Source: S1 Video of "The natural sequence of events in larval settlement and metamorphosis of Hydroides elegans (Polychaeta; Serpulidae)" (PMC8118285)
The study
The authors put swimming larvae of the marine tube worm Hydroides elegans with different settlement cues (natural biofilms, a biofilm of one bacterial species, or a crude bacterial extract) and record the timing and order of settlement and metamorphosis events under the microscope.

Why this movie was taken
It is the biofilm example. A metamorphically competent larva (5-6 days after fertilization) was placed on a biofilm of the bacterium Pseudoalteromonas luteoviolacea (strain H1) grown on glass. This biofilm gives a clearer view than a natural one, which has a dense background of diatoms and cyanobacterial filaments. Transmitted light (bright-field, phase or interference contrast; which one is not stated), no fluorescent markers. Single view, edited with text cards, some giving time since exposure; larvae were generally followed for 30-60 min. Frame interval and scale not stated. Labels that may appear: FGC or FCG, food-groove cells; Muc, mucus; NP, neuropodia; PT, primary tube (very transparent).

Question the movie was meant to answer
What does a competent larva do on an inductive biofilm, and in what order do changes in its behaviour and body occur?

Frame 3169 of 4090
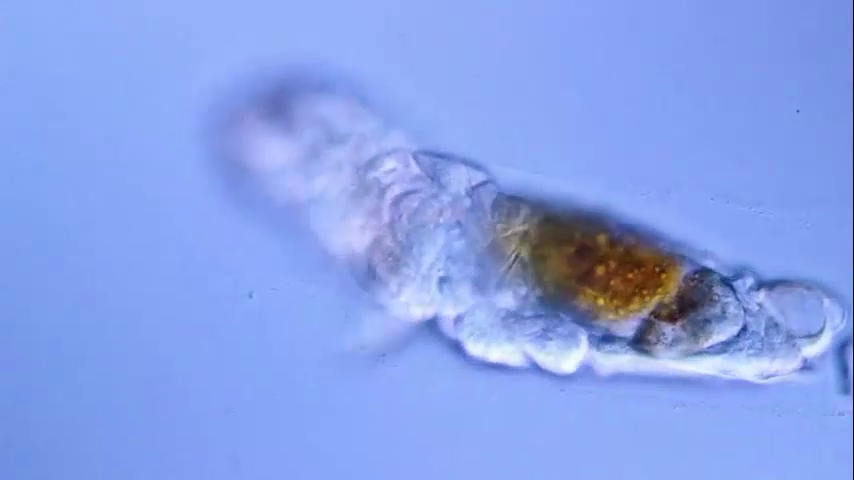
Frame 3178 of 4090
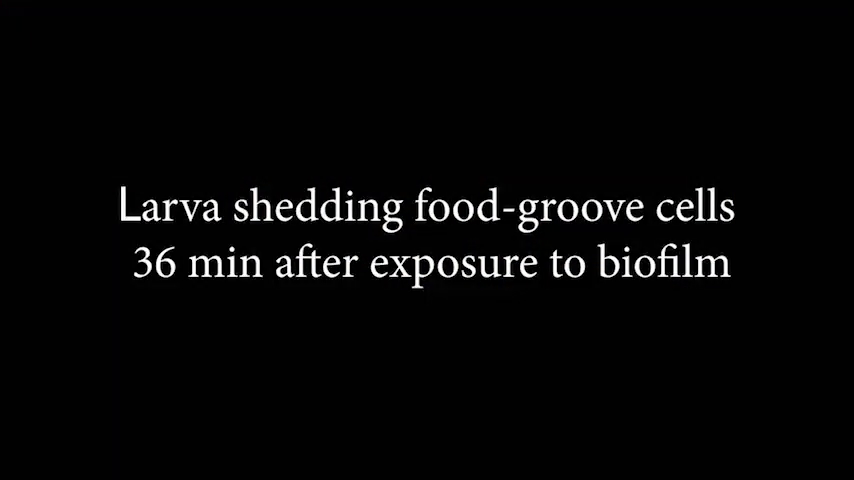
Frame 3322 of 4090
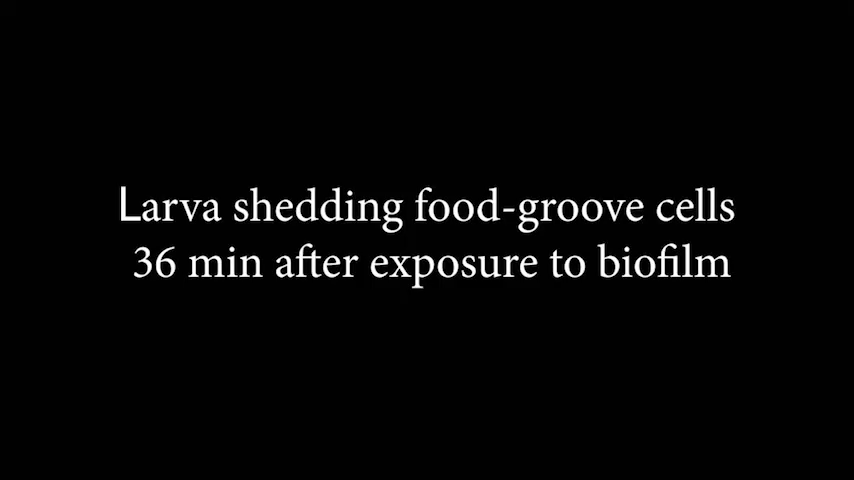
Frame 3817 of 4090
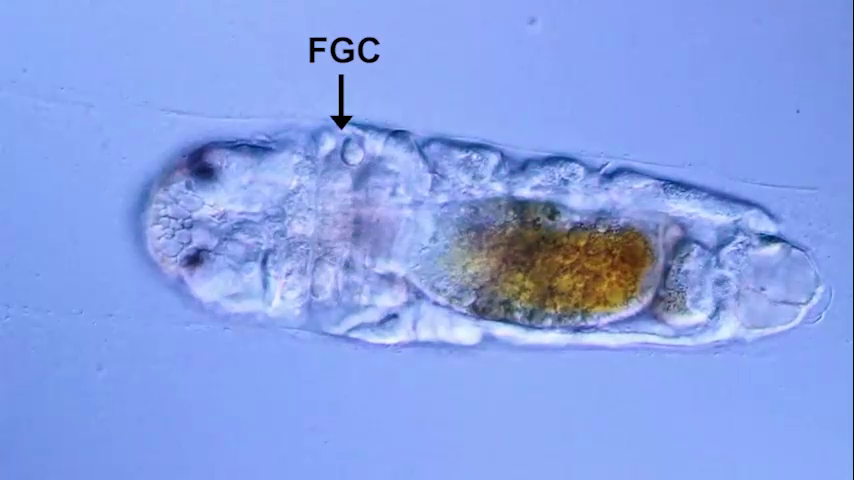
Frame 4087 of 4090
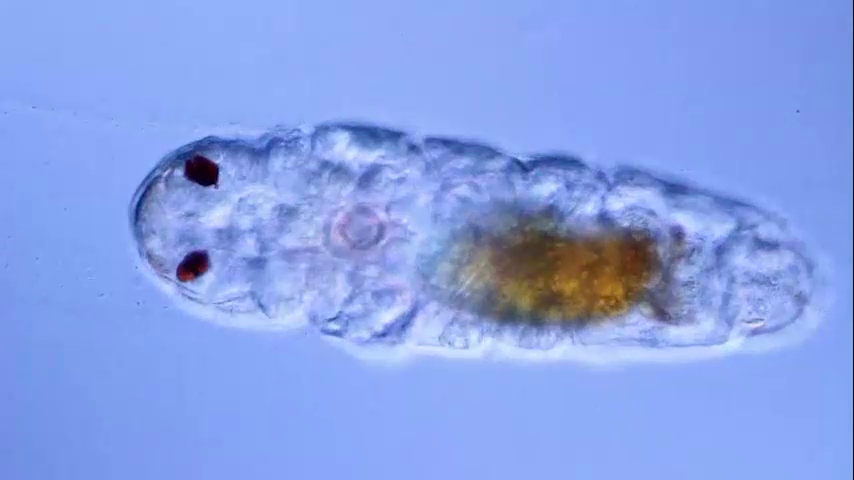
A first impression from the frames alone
Loosened food-groove cell moves inward and stays in the neck furrow instead of leaving. In the frames, clear rounded cells sit at the neck. One becomes a sharply bounded sphere (3817, 3861) lying farther back and inward than its neighbour. By 3974 it is only a bright spot, and it is never seen outside the body outline. The authors' word is shedding. By inference, several fates fit: the forward-turned collar may form a pocket that traps loose cells; the cell may be swept toward the mouth and eaten; or neighbouring tissue may engulf it. Some invertebrates eat discarded larval tissue, so recycling before the tentacles can feed is a real possibility. Focus changes could also hide a cell that did leave.

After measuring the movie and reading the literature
Tube-worm larva probably swallows one shed cell
In one settling tube-worm larva, a loosened feeding-groove cell slips inward, disappears from the neck, and soon afterwards a bright round body appears in the mouth and vanishes, which fits the authors' statement that shed cells are usually swallowed.

What could not be tested comes first: the cell cannot be followed without a break from neck to mouth, and everything here is one cell in one larva.

When a Hydroides larva settles it sheds ciliated cells of its feeding groove. The first reader saw one such cell round up in the neck furrow, move inward and not leave, and asked whether it was trapped, engulfed or eaten. The cell and its inward move are real; the claim that it stays is wrong.

The authors' arrow marks clear rounded bodies in the furrow. From 3767 to 3823 the brightest one moves about 10 px backward and 5 px inward, then sits still as a sphere until 3991. It is gone by 3998-4005. Focus was being changed, so I compared frames in which the rest of the head looked the same. In 4 of 4 such frames (4040, 4047, 4054, 4061; r=0.96-0.97) the sphere's place is 42-50 grey levels darker; frames that both hold the sphere differ by about 0-8.

Afterwards the mouth area brightens, from +5.8 to +22.3; 364 earlier matched pairs stayed between -5.0 and +4.1. A compact bright body stands out in three frames, 4068-4082, with peaks of 38.7-46.5 against at most 30.0 in 102 earlier frames. It lies inside the mouth ring at 4082 and is gone at 4089, which matches 4082 at r=0.96.

Some measurements speak against too firm a reading. At 4040-4061 the peak in the mouth is no stronger than a feature already present at 3487-3557, so the body's arrival is not tracked. It is dimmer than the sphere was (59.7-66.8). No well-matched earlier frame exists for the planes of 4082-4089. The matched pictures also show changes beside the old sphere site and at the body edge. A mouth movement or another particle therefore stays possible, and I put swallowing at about 80%. What carries the cell, and whether it is digested, is untested.

In the two tailocin movies, where no tube surrounds the larva at shedding, the cells hang outside or lie free.

The paper already gives the answer: its Results and this video's legend say shed cilia and cells are typically swept to the food groove and mouth and swallowed. Fig 3C shows that a cell can also lie free; Fig 2 and S1 Table give order and timing, not fate. Eating larval tissue is known on a larger scale in nemerteans. The pixel evidence checks the authors' sentence for one cell; it is not a new finding.

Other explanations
1) Focus hides a cell still at that place in the furrow (3%): against it, 4 of 4 matched-focus frames lack the sphere.
2) Mouth opening, pharynx movement or another particle makes the bright body, and the cell's fate is something else (12%, the main rival): for it, the unseen stretch and the lack of earlier matched planes for 4082-4089; against it, no such peak in 102 earlier frames and a spot that moves, then is gone at the same focus.
3) Burst in place or engulfed by neighbouring tissue (4%): the fast loss allows it, but neither predicts the mouth body.
4) Deeper collar pocket, or escape into the tube out of focus (4%): not excluded by a single focal plane; does not predict the mouth body. Rivals 3 and 4 need rival 2 to explain the mouth, so the shares overlap.

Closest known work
Nearest: PMC8118285 (opened), the source paper: same animal, same movie, same conclusion. What is left as new is only a frame-by-frame measurement of one cell. PMC3014920 (opened): a nemertean juvenile devours its larval body at metamorphosis; same idea of eating larval tissue, but the whole body. PMC5299685 (not opened, abstract): pilidial juvenile devours the larva. PMC11796346 (opened at search words): damage to Hydroides cilia by the bacterial arrays; the passages returned do not give the fate of shed cells.

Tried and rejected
Judging 3974 alone: replaced by pairs of equal focus. Counting all clear lobes as cells: the front lobe near (325,143) is present from 3326 to 4075 and seems to be body or collar. Points where the maximum tracker jumps to that lobe (3816, 3837, 3963) were ignored. Cell size: depends on focus. My first track of the mouth body from 4061: withdrawn, because a weak bright feature of similar strength was already there at 3487-3557. Mouth values at 4082-4089 against early frames: match only 0.68-0.75, replaced by 4082 against 4089. Real time was not inferred.

